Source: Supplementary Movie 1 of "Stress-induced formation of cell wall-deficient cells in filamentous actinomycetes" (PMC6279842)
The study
The authors grow filamentous actinomycetes, soil bacteria that form branching hyphae and extend at their tips, in media with high levels of osmolytes, and examine how this hyperosmotic stress affects growth and cell shape.

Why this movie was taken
To follow live germlings of wild-type Kitasatospora viridifaciens under hyperosmotic conditions. Spores were pre-germinated for 5 h in liquid medium, placed in an imaging dish and covered with a patch of LPMA, a solid medium containing 20% sucrose and magnesium chloride, at 30 °C. Single panel, greyscale; no fluorescent marker is mentioned, and it appears to be transmitted light. The germinated spore is the dark round body, from which the hypha grows. Each frame is an average intensity projection of in-focus planes from a stack with 1 µm spacing (40x water objective), with light intensity equalised over time. One frame every 5 min, clock printed from 0 to 770 min. Scale bar 10 µm.

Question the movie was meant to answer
How do the germling and its hypha grow and change shape over time on this medium, and where along the hypha do any changes occur?

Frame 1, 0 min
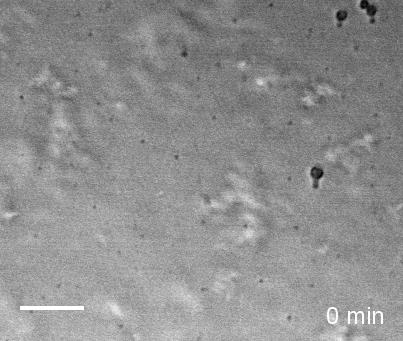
Kitasatospora viridifaciens is a filamentous actinomycete whose spores germinate into hyphae that lengthen only at their tips. In related streptomycetes, the protein DivIVA organises a complex at the tip that directs new peptidoglycan synthesis there, while the older wall behind stays largely rigid. Turgor stretches the newly made wall, and branches arise when new DivIVA foci set up further tips along the flank. Cross-walls are sparse, so long compartments share one cytoplasm.

The LPMA patch challenges this arrangement: its high sucrose draws water out of the cell and lowers turgor until the cell accumulates compatible solutes. The test is whether tip extension, wall assembly and membrane stay coordinated under that stress, or whether growth slows, branches differently or loses its tubular shape.

At the start, the central germling has already broken dormancy and polarised. Its round, dense spore body, about 2 µm across, carries a single germ tube under 1 µm wide and only about 1.5 µm long, so one growth site has been established during the pre-germination in liquid. Neighbouring spores bear similarly short outgrowths. No branch or swelling is visible yet, and a single frame cannot show whether the tip is extending or has paused after the osmotic shift.

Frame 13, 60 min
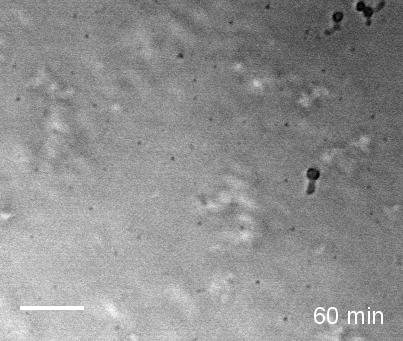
The germling's tip is still adding wall, but slowly: its tube has lengthened steadily from about 1.5 to a little over 2 µm, while the spore body has stayed about the same size. Well-fed streptomycete hyphae in ordinary media typically extend several micrometres or more per hour. Low turgor probably reduces the force stretching new wall, and the cell must also spend resources on building up compatible solutes. A lag normal for a young germ tube could contribute, and without a low-osmolarity control the two cannot be separated.

The outer part of the tube also looks slightly broader, perhaps because wall insertion is less tightly focused at the apex, though a small focus change could do the same.

Neighbours respond unevenly. One tube has bent sideways and gained roughly 2 µm. Another spore's original tube has barely grown, yet from 20–30 min an outgrowth appears on its opposite side and reaches about 1.5–2 µm by 60 min, probably a second germ tube. If so, new growth sites can still be established under this stress.

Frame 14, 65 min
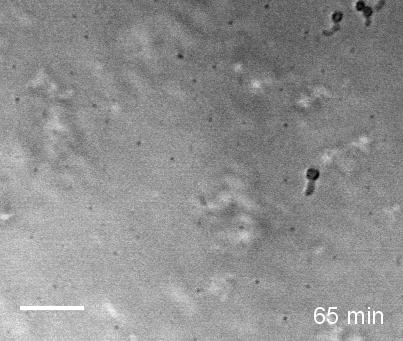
The germling appears to be still extending from its existing tip, but only slightly. Its tube gains at most about 0.2 µm relative to the spore body, close to what a small focus change could produce, so this one step does not show that growth has sped up. The added length lies at the far end, which leans a little further to one side, while the spore body and tube base hold their size. That fits new wall being inserted at the apex and the older wall staying put.

The end now looks narrower and more tapered, which weakens my earlier suggestion of a broadening outer tube and of less focused wall insertion; focus probably accounts for much of that appearance.

The neighbour's bent tube also reaches slightly further along its new direction, by perhaps 0.3 µm, so its tip probably remains active too. No new branch or swelling is evident, and polarity is holding under the osmotic stress so far.

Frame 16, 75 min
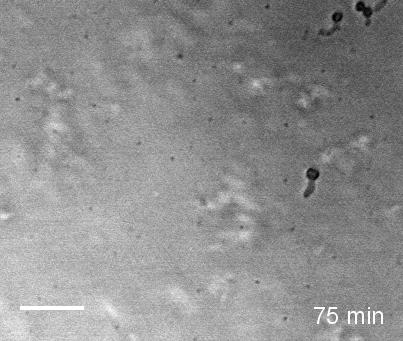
The germling's tip is still extending, and it is now steering. Over 10 min it advances by roughly 0.4 µm, and the added wall veers sideways, so the outer half of the tube curves away from a base that keeps its original direction. A bend confined to the youngest part fits apical growth: the tip complex probably inserts wall slightly off-centre, or the overlying medium deflects the soft apex, and the older wall does not straighten. If the rate holds, about 2 µm per hour, the tip is growing faster than its first-hour average. That would fit partial recovery of turgor through solute accumulation, but normal speeding-up of a young germ tube predicts the same, and so short a step carries measurement error.

The neighbour's bent tube gains more, about 0.6 µm, so its tip is clearly active. In the spore pair beside it, the newer outgrowth appears to lengthen while the short original tube barely changes. No branch or swelling is evident.

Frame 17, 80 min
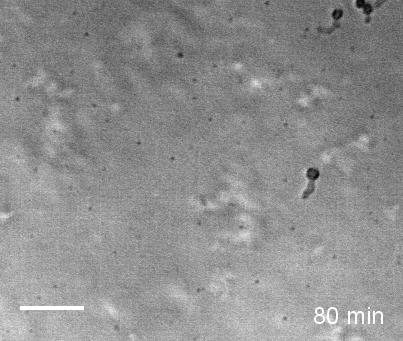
The germling's tip probably keeps advancing along its new course. The apex reaches about 0.3 µm further sideways, while the spore body and tube base stay in place. The bend is therefore being extended from its young end, which supports a sustained off-centre growth direction over a brief deflection. The gain is near the measurement limit, so it neither confirms nor rules out the faster rate suggested at 75 min. The tube's slimmer, paler outer part is not evidence of thinning, because the neighbour's tube pales too, as a focus change would produce.

Relative to their own spores, the neighbour's bent tube and the pair's newer outgrowth gain at most 0.2 µm. These neighbours shift together by about 0.4 µm, probably carried passively by the medium. No branch or swelling is evident, so the germling still keeps a single polarised tube under osmotic stress.

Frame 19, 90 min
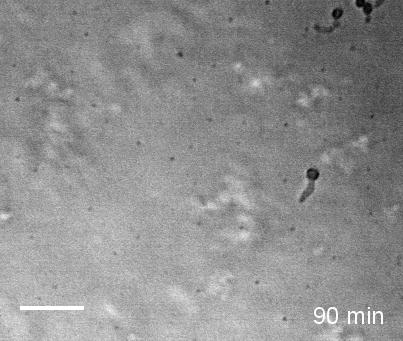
The germling's tip is now extending clearly and has settled on its new heading. Over 10 min the apex advances about 0.7 µm relative to the spore body, through two successive gains in the same oblique direction. This is above the measurement limit and corresponds to roughly 4 µm per hour, which strengthens the case for faster growth than in the first hour. Restored turgor, a larger wall-building complex at the tip, or both could explain it; the movie cannot separate osmotic adaptation from ordinary germ-tube maturation.

The spore body and narrow base stay the same size and in place, so the added length still comes from the apex. The tube looks broader just beyond the base and tapers toward the tip, but this is too slight, given focus changes, to call a swelling.

The neighbour's bent tube gains about 0.4 µm and its end begins to curve again, so its tip is probably steering too. The spore pair's short tube barely changes, and no branch is evident.

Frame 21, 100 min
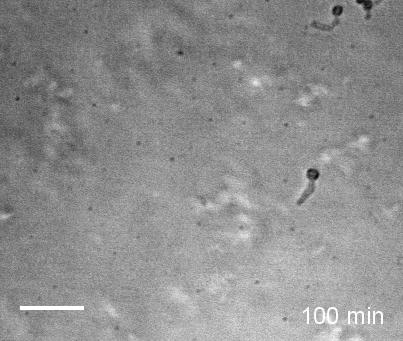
The germling's tip holds both its heading and its faster pace: the apex advances about 0.6 µm in 10 min, roughly 3.5 µm per hour, with growth in both 5-min steps. The tube is now about 4.5 µm long, and most of the added length has come since 60 min, so the speed-up is lasting. The wall-building complex is probably well established, with enough turgor to stretch new wall despite the sucrose, though osmotic recovery and normal maturation still cannot be separated.

The spore body, base and bend stay in place, as expected if older wall is rigid. The broader zone beyond the base has not enlarged and the tube looks more even, which argues against early swelling.

The neighbour's tip gains a similar 0.6 µm and its end curves further, confirming that it is steering. Its spore, the pair and nearby specks shift together and partly return, a passive displacement. The pair's short tube still barely changes, and no branch is evident on the central germling.

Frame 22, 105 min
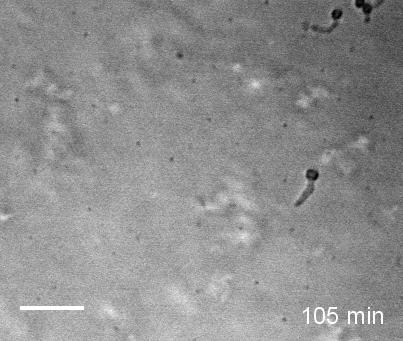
The germling's tip probably keeps inserting wall along the same oblique course. Relative to the spore body, the apex gains about 0.3 to 0.4 µm, with the spore body, base and bend unchanged. One such step is near the measurement limit, but it matches the roughly 4 µm per hour seen since 80 min, so growth appears steady rather than still accelerating. That would fit a tip whose wall supply and turgor are roughly in balance, though the movie measures neither. The tube remains slender and fairly even, with no swelling or branch, so polarity holds under the sucrose.

The neighbour and the spore pair move together by about 0.5 µm, again a passive shift. Once this is subtracted, the neighbour's tube shows no clear gain. A dark spot just beyond its tip looks larger now, but specks have lain there since the first frame, before the tube came near, so this is probably particles embedded in the medium and I do not count it as new growth. The pair's short tube remains essentially stalled.

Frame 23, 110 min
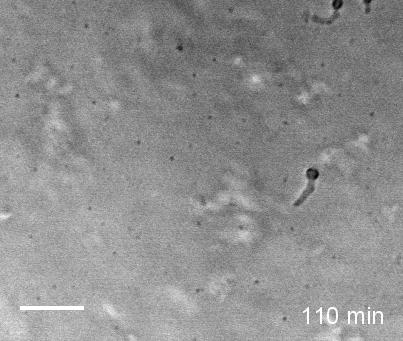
The germling's tip probably keeps adding wall along its established oblique heading. Relative to the spore body, the apex gains about 0.3 µm, again close to the measurement limit but in line with the roughly 4 µm per hour seen since 80 min. The tube is now about 5 µm long. The spore body and base keep their size, so wall insertion appears to remain apical.

The bend looks a little more angular on its outer side, where a branch or local widening could begin. The contrast along the tube also changed, though, so one frame is not evidence of either.

The medium itself deforms: neighbours and specks farther from the germling move together by up to about 1.5 µm, while those near it barely shift, perhaps as the patch settles or swells. After subtracting this, the neighbour's tube shows no clear gain, so it may have slowed since 100 min. The spot beyond its tip travels with it, as particles embedded in the same medium would.

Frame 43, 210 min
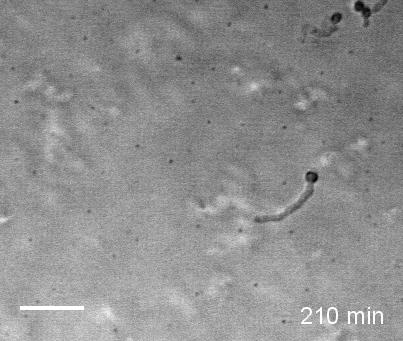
The germling is still a single tip-growing tube, and its pace dips before it recovers. Measured from the spore centre, the tube lengthens from about 5.5 to 11.5 µm: the apex advances at only about 2.5 µm per hour until about 160 min, slower than the 4 µm per hour before, then at nearly 5. The later speed-up could reflect a larger tip complex, better-restored turgor or simple maturation; the temporary slowing has no visible cause. From about 175 min the apex turns again in the same sense, while the earlier curve holds its shape, as expected if wall behind the tip is rigid.

The angular bend noted at 110 min has produced no branch or swelling, so it was probably just the original kink. Width stays under 1 µm along the tube, so the sucrose is not yet disrupting cylindrical wall assembly.

Beyond the neighbour's tube, a blurred curved shape comes and goes beside the old specks while that tube's focus changes, so it does not show whether its tip is growing. In the spore pair, the original tube remains short, while the opposite outgrowth reaches the field edge, supporting a switch to a second growth site.

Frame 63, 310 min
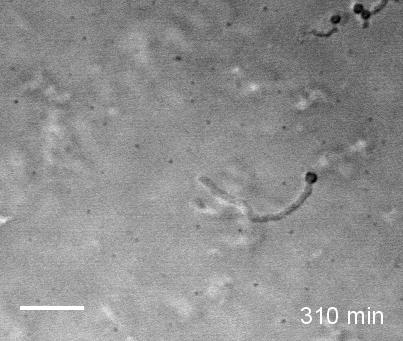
The germling's tip keeps building wall without a pause and speeds up while making its sharpest turn yet. Almost 11 µm is added in 100 min, bringing the hypha to roughly 22 µm. Extension rises from about 5 µm per hour until 250 min to about 7.5 after it, so the sucrose is not now preventing brisk growth.

At 215–225 min the apex itself curls steeply to one side and simply keeps advancing, so the bend is the original tip steering and not a branch emerging behind a stalled one. At 250–260 min it turns again, onto the oblique course it then holds. Both turns lie beside out-of-focus material already there before the tip arrived, so an obstacle may have deflected the soft apex; a drifting tip complex could do the same.

The older curve holds its shape, again consistent with apical growth. The youngest segment looks broader and paler, but its bright edge suggests defocus, so it is not evidence of swelling.

The neighbour's tube gains little, if anything. By the end, a soft-edged bulge begins to show beside its spore, facing the pair.

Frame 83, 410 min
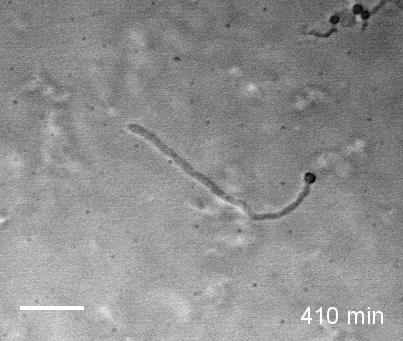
The hypha's tip drives steady growth for most of this interval, then nearly stops. The apex advances about 13–14 µm, to a total of roughly 36 µm. Extension holds at 9–10 µm per hour on a nearly straight course until about 395 min, then gains only about 0.5 µm in the last 15 min. The final stretch also veers slightly. The tip may be meeting resistance, reorganising its wall-building complex or losing turgor; a tip leaving focus could also hide growth.

The spore body and older curves hold their shape, and no second tip leaves the sharp bend, so the hypha still grows from one apex. The distal segment stays slightly broader than the base now that it is sharper, about 0.9 against 0.7 µm, so the tip probably built a wider tube as it matured, and defocus was not the whole explanation.

The bulge beside the neighbour's spore enlarges, filling the gap to the spore pair by about 340 min, and a second rounded outline shows near the pair's long outgrowth by 370–390 min. Steady enlargement from one spore favours a real, soft-walled or wall-poor swelling over mere defocus, though its exact origin is unclear.

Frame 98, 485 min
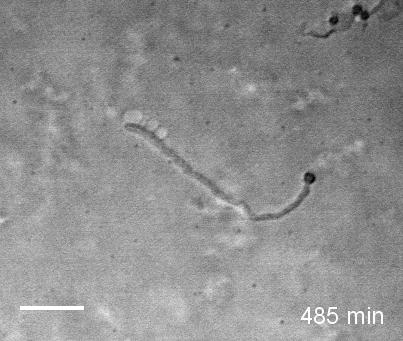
The hypha has stopped extending and its tip region is now extruding round bodies, probably membrane-bounded cytoplasm escaping through young wall. The apex gains under 1 µm in 75 min, so the slowdown from about 395 min was a real arrest, and it preceded extrusion by some 25–30 min. By 420–425 min small bodies show at two places at once, beside the apex and about 5 µm behind it, and from 430–435 min a third appears between them. They round up by 455 and reach about 1.5 µm, and nearly 3 µm for the apical one, by 485 min.

All lie along one flank within about 6 µm of the tip, where wall is youngest, while the older hypha keeps its shape. Several near-simultaneous openings suggest a weakened stretch of wall more than a single puncture; wall hydrolysis probably outpaced synthesis there. Round, pale bodies wider than the hypha suggest little or no rigid wall, with sucrose protecting them from bursting. This species is known to form wall-deficient S-cells under hyperosmotic stress [PMC12402492], and these bodies fit that description, though whether they carry DNA cannot be judged here.

The neighbours' rounded patches persist, which makes extruded material likely there too.

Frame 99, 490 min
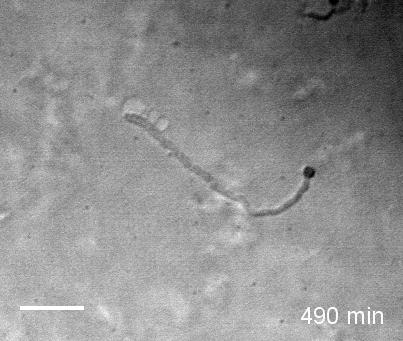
The hypha's tip remains arrested, and its extruded bodies probably keep filling with cytoplasm. The largest, beside the apex, widens from about 2.5–3 to 3–3.5 µm and its rim becomes clearer, while the two smaller ones change little. One step that includes a focus and lighting change makes this growth tentative. All three stay against the same young flank, with none bursting or leaving, as expected if sucrose balances the pressure across a membrane with little wall.

The apex's apparent movement is passive: the medium carries tip, spore body and specks along together, by amounts rising to about 3 µm toward the neighbours, which are now partly out of the field. The distal hypha looks paler and more mottled, which could mean contents are draining into the bodies, but the optical change could do the same.

Nothing grows from the spore opposite the germ tube: the faint streak there has kept the same pattern since the first frame, so it is background in the medium.

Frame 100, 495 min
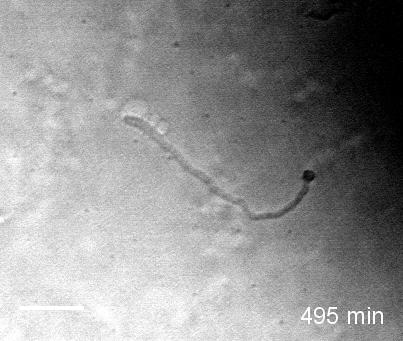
The hypha's tip remains arrested and its extruded bodies hold steady, so this step looks like a pause more than further outflow. Relative to the spore body the apex shifts by only about 0.4 µm while the medium is still moving, too little to count as renewed extension. The largest body stays about 3.5 µm across, and all remain against the same young flank without bursting or detaching. That is consistent with sucrose balancing pressure across a soft, wall-poor boundary, though 5 min is too short to show that filling has ended.

The distal hypha now looks more uniform and less mottled, which weakens my suggestion at 490 min that its contents were draining; the strong lighting change probably explains both appearances. The older curve keeps its shape, as rigid wall should.

No second germ tube or branch is evident, so the arrested apex has not yet been replaced by another growth site.

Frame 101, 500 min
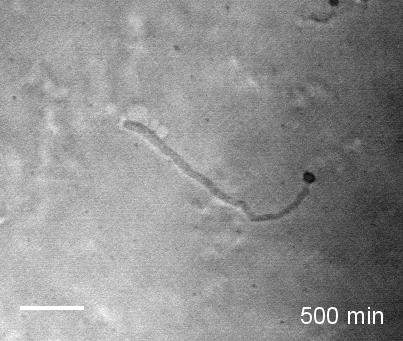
The hypha's tip stays arrested, but its apex may be starting to extrude again. Relative to the spore body the tip gains no measurable length, while a thin bright cap now covers the very apex, where nothing comparable showed 5 min earlier. It could be the first sign of material leaving through the youngest wall, although focus and lighting also change in this step, so it needs to persist to count.

The earlier bodies stay intact beside the same young flank. The largest is still about 3–3.5 µm across, and its apparent slight shrinkage comes with a fainter rim, as a focus change would produce. None bursts or visibly detaches, still consistent with membrane-bounded cytoplasm protected by the sucrose, although the movie cannot show whether they still connect to the hypha.

The hypha behind them keeps its width and bends and looks evenly dense, which further weakens the idea that it was draining into the bodies. The neighbour's spore re-enters the field through passive movement of the medium.

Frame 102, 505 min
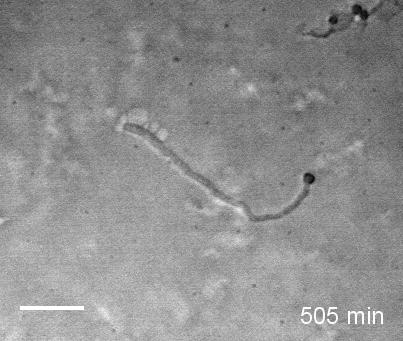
The hypha's arrested tip is extruding again, now at the apex itself. The bright cap seen at 500 min persists and has resolved into two small rounded lobes, each about 1 µm, wrapped around the apex beside the largest body. That the signal lasts as focus and lighting recover favours new material leaving the youngest wall over an optical effect. Extrusion without extension suggests that the apical wall is still weaker than the pressure behind it, and that polar wall building has not resumed.

Tip and bodies shift together by about 0.5 µm with the medium, and the hypha gains no measurable length. The earlier bodies are stable: the largest spans roughly 3–3.5 µm, and the two smaller ones are more clearly separate, as sharper focus would make them. All three keep their places beside the same young flank, and none fuses, bursts or detaches.

The neighbours return by about 3 µm through passive movement of the medium. The single spore's short tube keeps its shape, and a small pale spot lies beside the pair.

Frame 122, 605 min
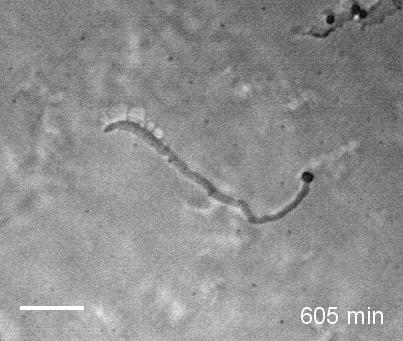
The hypha has resumed tip growth, slowly and off-centre, while its young flank extrudes more material. The apex gains about 3–3.5 µm, mostly after 520 min, so roughly 2 µm per hour against more than 9 before the arrest. The new segment is narrower, about 0.75 µm against 0.9 behind it, and from about 540 min it emerges from the blunt old apex and curves away from the extruded bodies. This could be the old tip complex restarting to one side or a new one set up beside it; without a tip marker the two look alike. Perhaps wall on the bodies' side is looser and expands more, or the bodies push the tip aside.

The material that appeared at the apex at 500–505 min swells into a further body between the largest one and the new tip, reaching nearly the same size by 545–570 min; a fainter one lies beside the present tip. Older bodies keep their places while new ones appear closer to the apex, so extrusion tracks the youngest wall. The two large bodies meet along a flattened boundary without fusing, as soft, separately membrane-bounded compartments would. Limited polar growth and extrusion therefore proceed side by side.

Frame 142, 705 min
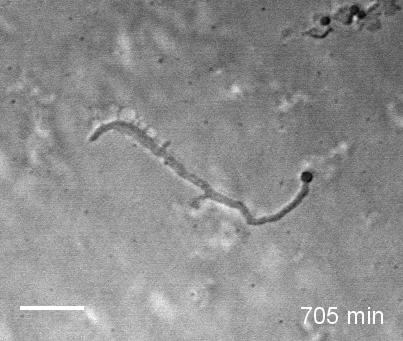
The germling is now establishing growth sites behind its impaired tip, so extrusion has not ended polarity. On the flank that carries the bodies, but behind them, a side outgrowth begins as a nub at about 610–625 min and reaches roughly 1–1.5 µm. About 10 µm further back, a slender shaft of about 2–2.5 µm darkens on the opposite flank between about 660 and 690 min. A blurred patch of background has lain at its outer end since the start, so only the shaft joining the hypha is new, and part of its appearance may be focus. In streptomycetes, branches arise at DivIVA foci, many of which split off from the tip focus and stay behind on the side wall [PMC3297577]; that is probably happening here, perhaps helped by the weakened main apex.

The main tip still creeps: it gains about 2.5 µm, or 1.5 µm per hour, continuing its curve away from the bodies. No clear new sphere forms at the apex, so extrusion may be easing. The large body nearer the tip fades, through shrinkage, rupture or defocus, while its partner persists, perhaps slightly smaller.

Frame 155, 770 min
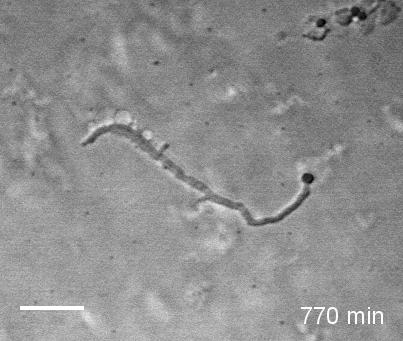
The hypha is almost stationary again but still intact, so extruding material has neither killed it outright nor let it return to fast polar growth. After subtracting passive movement, the main tip gains only about 1 µm in 65 min, keeping its curve. The wall-building complex there is probably still present but weak, or turgor is now too low to stretch new wall.

The newer growth sites do little better. The side outgrowth behind the bodies remains a slender stub of about 1.5 µm. The branch further back persists as a distinct, thin shaft of about 2.5–3 µm, which supports a real branch, but its outer end merges with the old background patch, so any lengthening cannot be measured.

The remaining large body stays about 2.5 µm across, with a smaller one beside the same flank. Neither bursts or visibly detaches, as expected of soft, osmotically protected compartments, though the movie does not test for wall or DNA. Rounded bodies beside the spore pair are now clearer, so extrusion probably occurs in other germlings too.

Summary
*Kitasatospora viridifaciens* germlings grow by inserting wall at the hyphal tip, while the older wall keeps its shape. On this high-sucrose medium, the followed germling lengthened slowly in the first hour (1.5 to just over 2 µm), then sped up, with one dip at 110–160 min, to 9–10 µm per hour. It reached roughly 36 µm by 395–410 min, and the tip then nearly stopped. By 420–425 min small bodies showed beside the apex and about 5 µm behind it, and from 430–435 min a third lay between them, all on one flank. They rounded up by 455 min and grew to as much as 3–3.5 µm without visibly bursting, as expected of membrane-bounded cytoplasm escaping through weakened wall and osmotically protected by the sucrose. They fit the wall-deficient S-cells known from this species under hyperosmotic stress [PMC12402492], but the movie tests neither their wall nor their contents. At 500–505 min the arrested apex extruded again, forming a further large body. After about 520 min a narrower tip crept forward some 6–7 µm in total, curving away from the bodies and slowing from about 2 to 1 µm per hour. A side outgrowth began at 610–625 min and a branch about 10 µm further back became distinct by 660–690 min. The hypha was almost stationary by 770 min.

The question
The hypha elongates as a polarised tube, arrests, extrudes round bodies beside its young tip, then resumes slow, curved growth. The frames at 90, 310 and 410 min show tubular tip growth; those from 425 to 505 show arrest and extrusion; 605 and 770 show limited recovery. Extrusion is confined to one flank, within about 6 µm of the apex when it begins, and the older hypha keeps its bends and stays intact.

The movie answers where and when the shape changes clearly for this one hypha. How general it is and why it happens are answered only partly: neighbours also gain rounded bodies, one of them from about 310 min, but they are mostly blurred, and there is no low-osmolarity control. Whether the bodies lack wall, carry DNA or detach as viable cells is not answered.

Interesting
1. Tip arrest precedes extrusion by about 25–30 min. Stalled wall synthesis with continuing hydrolysis could weaken the apex. I am fairly sure of the order in this hypha, but not of the cause. Imaging many tips with tagged DivIVA and a fluorescent D-amino acid would show whether the tip complex disperses or synthesis drops before bulging.

2. Extrusion is one-sided, starts at separate places almost together, and later growth curves away from the bodies. The wall on that flank may be looser, or the bodies may push the tip aside. The pattern is clear; the mechanism is a guess. Mapping new wall around the tip, and removing the bodies by laser, could separate these.

3. Polarity survives: a narrower tip emerges from the old apex, and a stub of about 1.5 µm arises behind the bodies. Weakening of the main tip may release new growth sites, as subapical DivIVA foci could do. I am confident of the stub, but not that extrusion triggers it, nor whether the tip is restarted or new. Tracking DivIVA in extruding and non-extruding hyphae would test this.

